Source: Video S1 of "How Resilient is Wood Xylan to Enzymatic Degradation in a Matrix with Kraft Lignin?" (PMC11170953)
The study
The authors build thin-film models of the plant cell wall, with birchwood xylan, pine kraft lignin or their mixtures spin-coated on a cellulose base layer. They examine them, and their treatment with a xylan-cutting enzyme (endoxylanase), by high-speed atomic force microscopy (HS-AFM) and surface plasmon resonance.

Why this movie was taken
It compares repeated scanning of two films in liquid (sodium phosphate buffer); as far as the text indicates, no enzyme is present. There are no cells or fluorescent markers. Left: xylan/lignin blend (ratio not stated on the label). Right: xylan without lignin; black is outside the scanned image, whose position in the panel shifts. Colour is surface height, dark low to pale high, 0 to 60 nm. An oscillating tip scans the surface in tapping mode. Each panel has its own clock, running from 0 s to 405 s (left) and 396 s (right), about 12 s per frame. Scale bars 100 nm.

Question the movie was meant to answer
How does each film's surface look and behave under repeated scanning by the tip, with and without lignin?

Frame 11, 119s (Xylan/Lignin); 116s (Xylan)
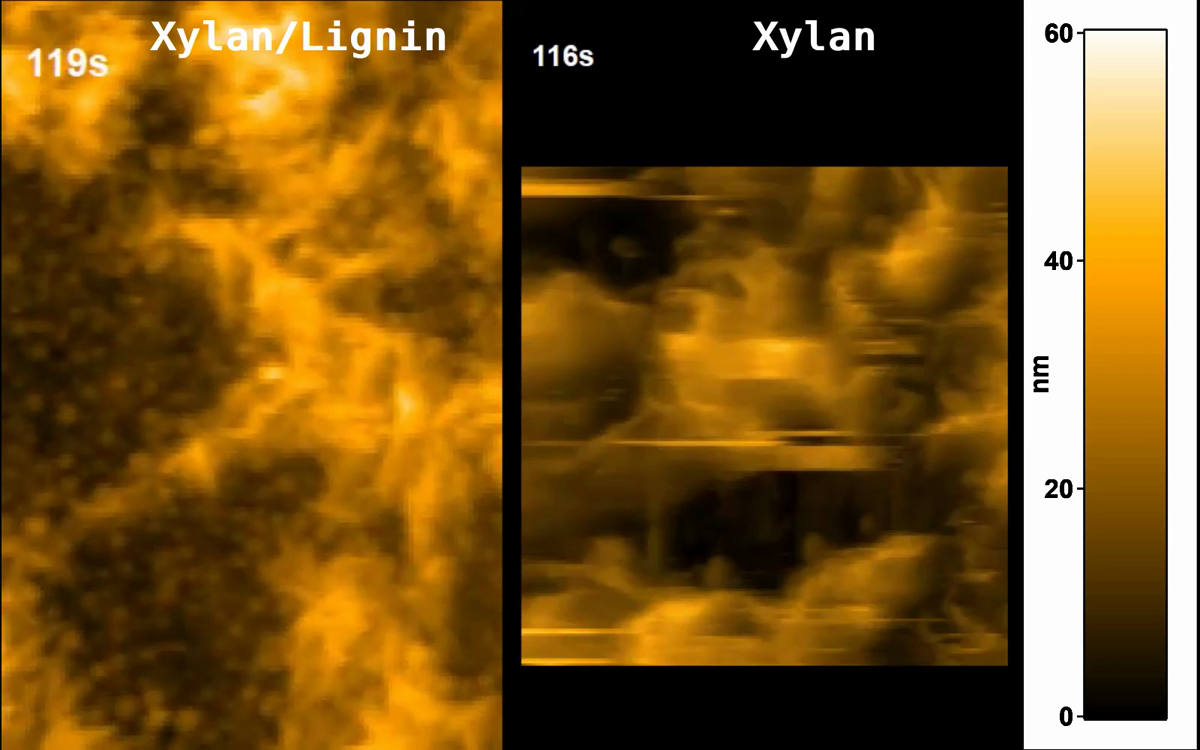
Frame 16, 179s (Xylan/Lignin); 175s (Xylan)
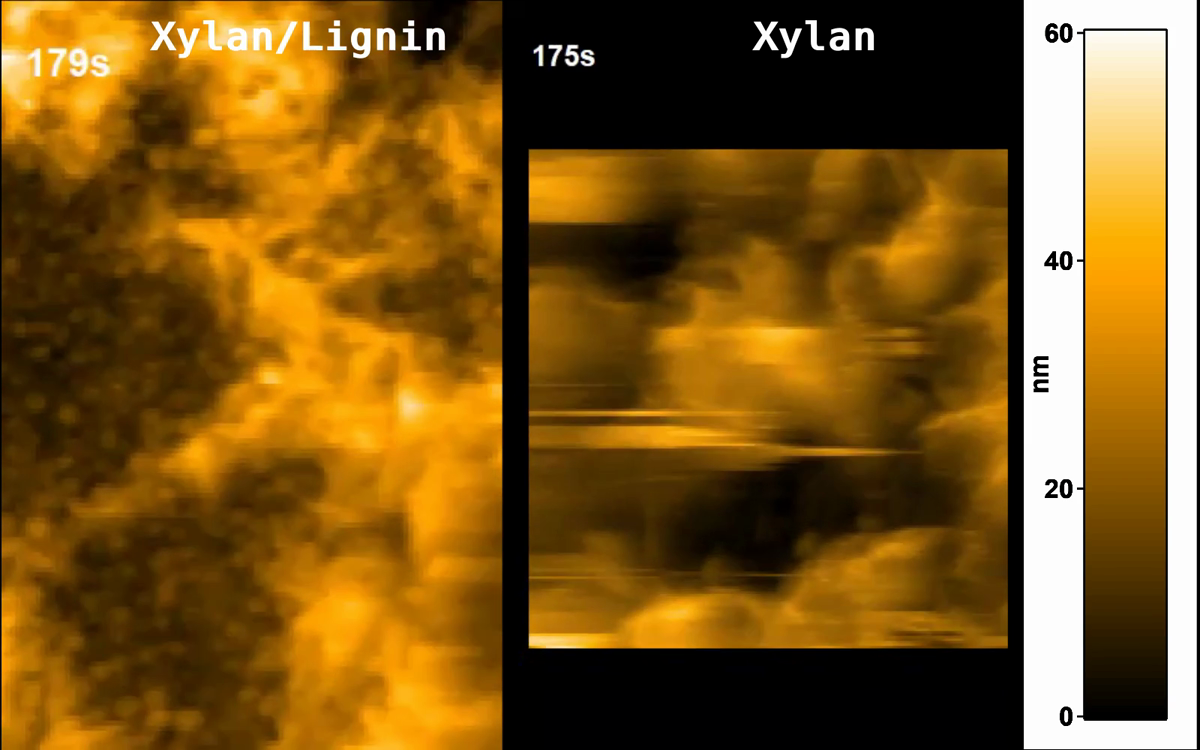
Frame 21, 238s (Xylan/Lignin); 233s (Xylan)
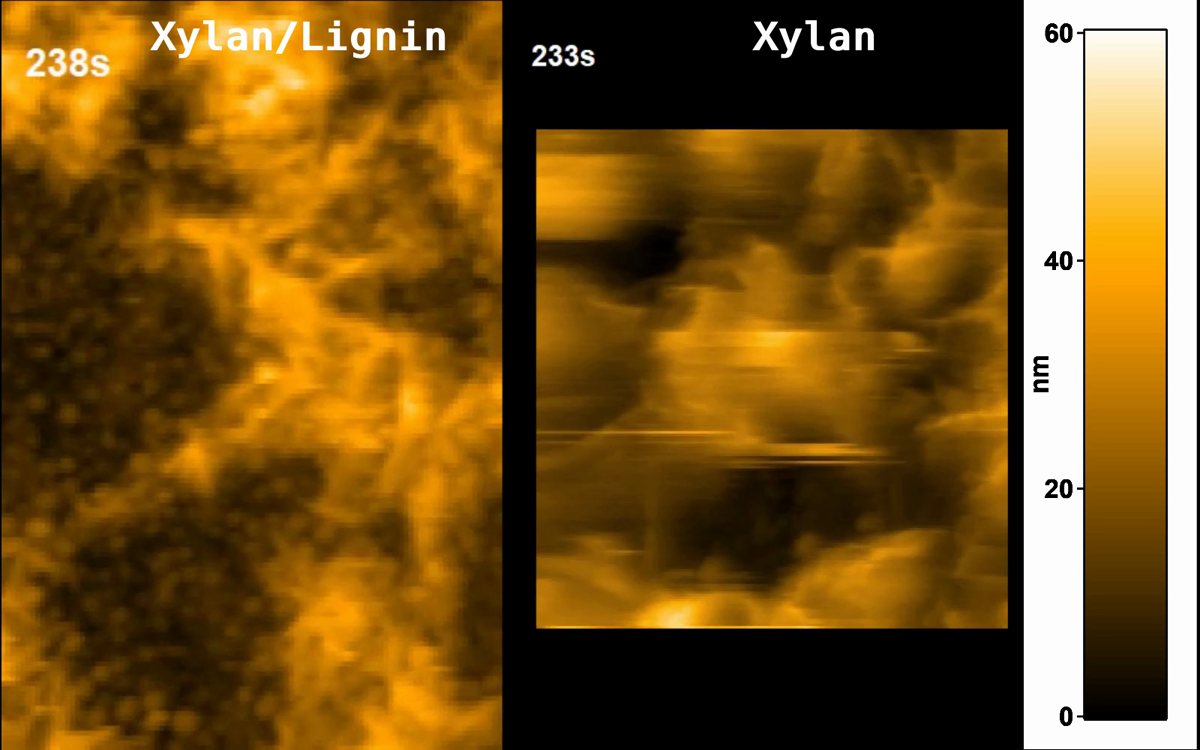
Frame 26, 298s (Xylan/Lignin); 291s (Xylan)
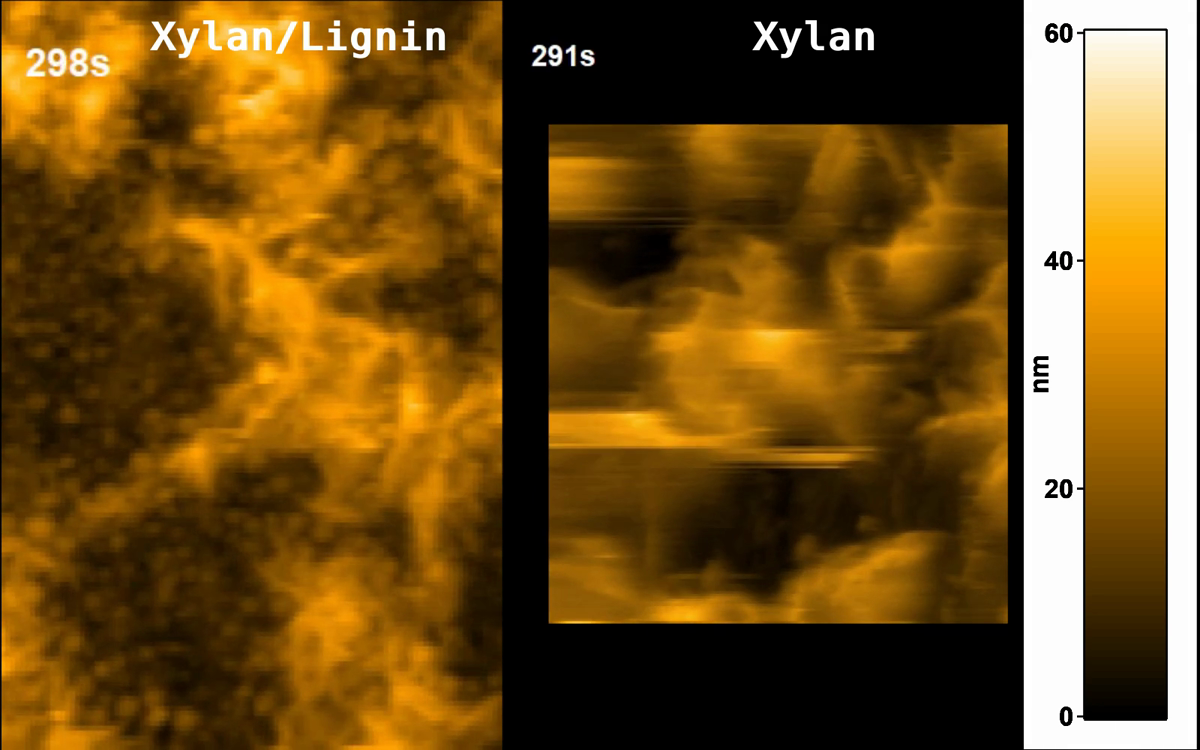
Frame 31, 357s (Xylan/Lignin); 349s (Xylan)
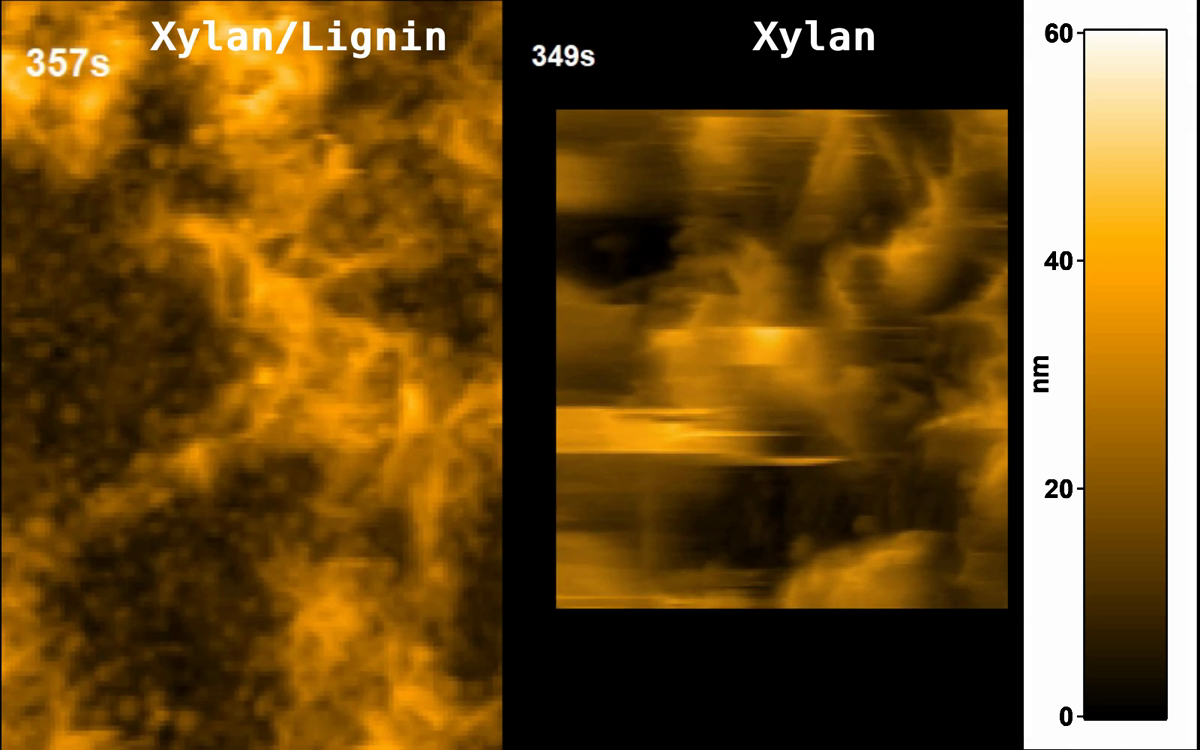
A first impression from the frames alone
Separate sites in the xylan film change together at about 128-140 s and partly revert between about 245 and 326 s, as if the film or the tip entered a second state. Seen: within one or two scans (128-140 s) a raised band covers the upper-left hollow, the left-foot band becomes frequent, the recess in the mound's lower edge becomes shallow, and the lump on the hollow floor fades. The darkest part of the large hollow also shrinks around then. Later the recess returns, the lower part of the upper-left band drops and the lump is clear again, although the left-foot band stays. The notes treat these as separate weak sites. Inference: distant sites switching nearly together suggest one shared cause, most simply hydrated xylan picked up by the tip (making it blunter or stickier) and later partly shed. If so, xylan transfer to the tip would be the real sign of weak cohesion. A shared change in setpoint or feedback is the main alternative.

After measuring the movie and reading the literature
Whole-image blur mid-scan mimics film changes
Partway through one scan of the xylan film the image becomes blurrier and then slowly sharpens again, so several apparent film changes at that moment probably share one cause in how the probe images the surface, although whether that is a tracking change or xylan stuck to the tip cannot be settled from the video.

The first reader noticed several places in the lignin-free xylan film seeming to change together at 128-140 s, and proposed a shared cause, most simply xylan on the tip. The cause cannot be tested here: there is no amplitude, phase or setpoint record. A shared entry is supported; a shared exit is not.

Heights were recovered from the colour bar and fine detail measured frame by frame. Detail falls in 7 of 7 zones between frames 11 and 13, including zones where no event had been named, while the blend panel in the same video frames does not change. The timing is finer than a frame. In frame 12 all 4 upper strips look more like frame 13, and all 10 lower strips more like frame 11, some narrowly. Injection frames in sister movies indicate that images are built from bottom to top; drift-dependent stretching agrees only weakly. One event during frame 12 would then explain why the upper-left hollow changes in frame 12 but the recess and left foot, lower down, wait until frame 13.

Some measurements weaken the picture. A milder dip in detail occurs around frames 5-6, lump and recess also vary before frame 12, and dark-hollow area is erratic.

The return is different. Sharpness climbs gradually from about frame 19 onward. The upper-left band fades slowly, whereas the left-foot band becomes persistent and needs a local cause, plausibly loose xylan.

What changed? None of 4 comparable movies shows the same order of events. One, si_006, of a lignin-containing film, shows the reverse: detail decays over several scans and is restored abruptly three times, twice in mid-frame. That looks like slow amplitude drift with manual readjustment, but slow fouling with sudden cleaning of the tip would look alike. Smearing along the scan line, a slight left-to-right lag and raised bands highest at the left edge favour tracking. Against this, simple isotropic blur fits equally well, and the dilation test for a blunter tip is split between the two zones. The authors state that raising the setpoint reduces force at the expense of resolution. I put a tracking change at about 50% and xylan pickup at about 30%.

The paper reports streaks from displaced xylan and the setpoint trade-off, but in what I read it does not mention this switch. Contaminated or damaged tips are a familiar HS-AFM problem. The lesson is modest: the apparent filling of hollows near 130 s in Video S1 should not, by itself, be read as film motion.

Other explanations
1. Hydrated xylan picked up by the tip and slowly shed; about 30%. For: sudden onset, gradual recovery, field-wide blur; isotropic blur fits; in the lower zone dilation is slightly better than no change (1.72 against 1.78) and erosion worse (1.95); the si_006 film also contains xylan, and its sawtooth can be read as fouling and cleaning. Against: the upper zone shows the opposite (dilation 1.80-1.90, unchanged 1.72, erosion 1.70-1.79), and smearing is along the fast axis.
2. Independent local film changes that happen to coincide; about 15%. For: the sites reverse at different times, the left-foot band persists, and lump and recess vary before frame 12. Against: zones without a named event lose detail in the same scan, ordered by scan line.
3. Video compression, colour scaling or drift correction; about 5%. For: mean level and drift rate also change around frames 11-13. Against: no step in the left panel, and the blur begins part-way through a frame.

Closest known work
Nearest opened: PMC9813222 (passages), HS-AFM blind tip reconstruction. Same: blunt tips blur the image, and damaged or contaminated tips are a frequent artefact. Different: protein system, no timed mid-scan switch and recovery. 
PMC11170953 (source, opened): same film and movie; gives setpoint-against-resolution and tip-displaced xylan; does not describe the switch.
Only abstract openings seen: PMC7592071 (lines of an HS-AFM frame are recorded at different times; same principle as my timing), PMC3869265 (setpoint, force and resolution in liquid), PMC5105056 (tip wear, one-way, unlike the recovery here).
Five searches found no report of this xylan case. What is left as new is only the timing of one artefact in one movie.

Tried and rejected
Grey-scale dilation and erosion as a tip-blunting test: lower zone weakly for, upper zone against. Row-wise height step at the switch: offsets vary over many rows, no clean jump. Horizontal against vertical blur: horizontal detail fell more (top 0.69 to 0.47-0.55; vertical 0.88 to 0.78-0.81), but vertical detail is contaminated by line streaks. Drift-stretch test of scan direction: right sign, weak correlation. Dark-hollow area: too sensitive to per-frame offset. Formal blind tip reconstruction was not run on the 8-bit, resampled video.

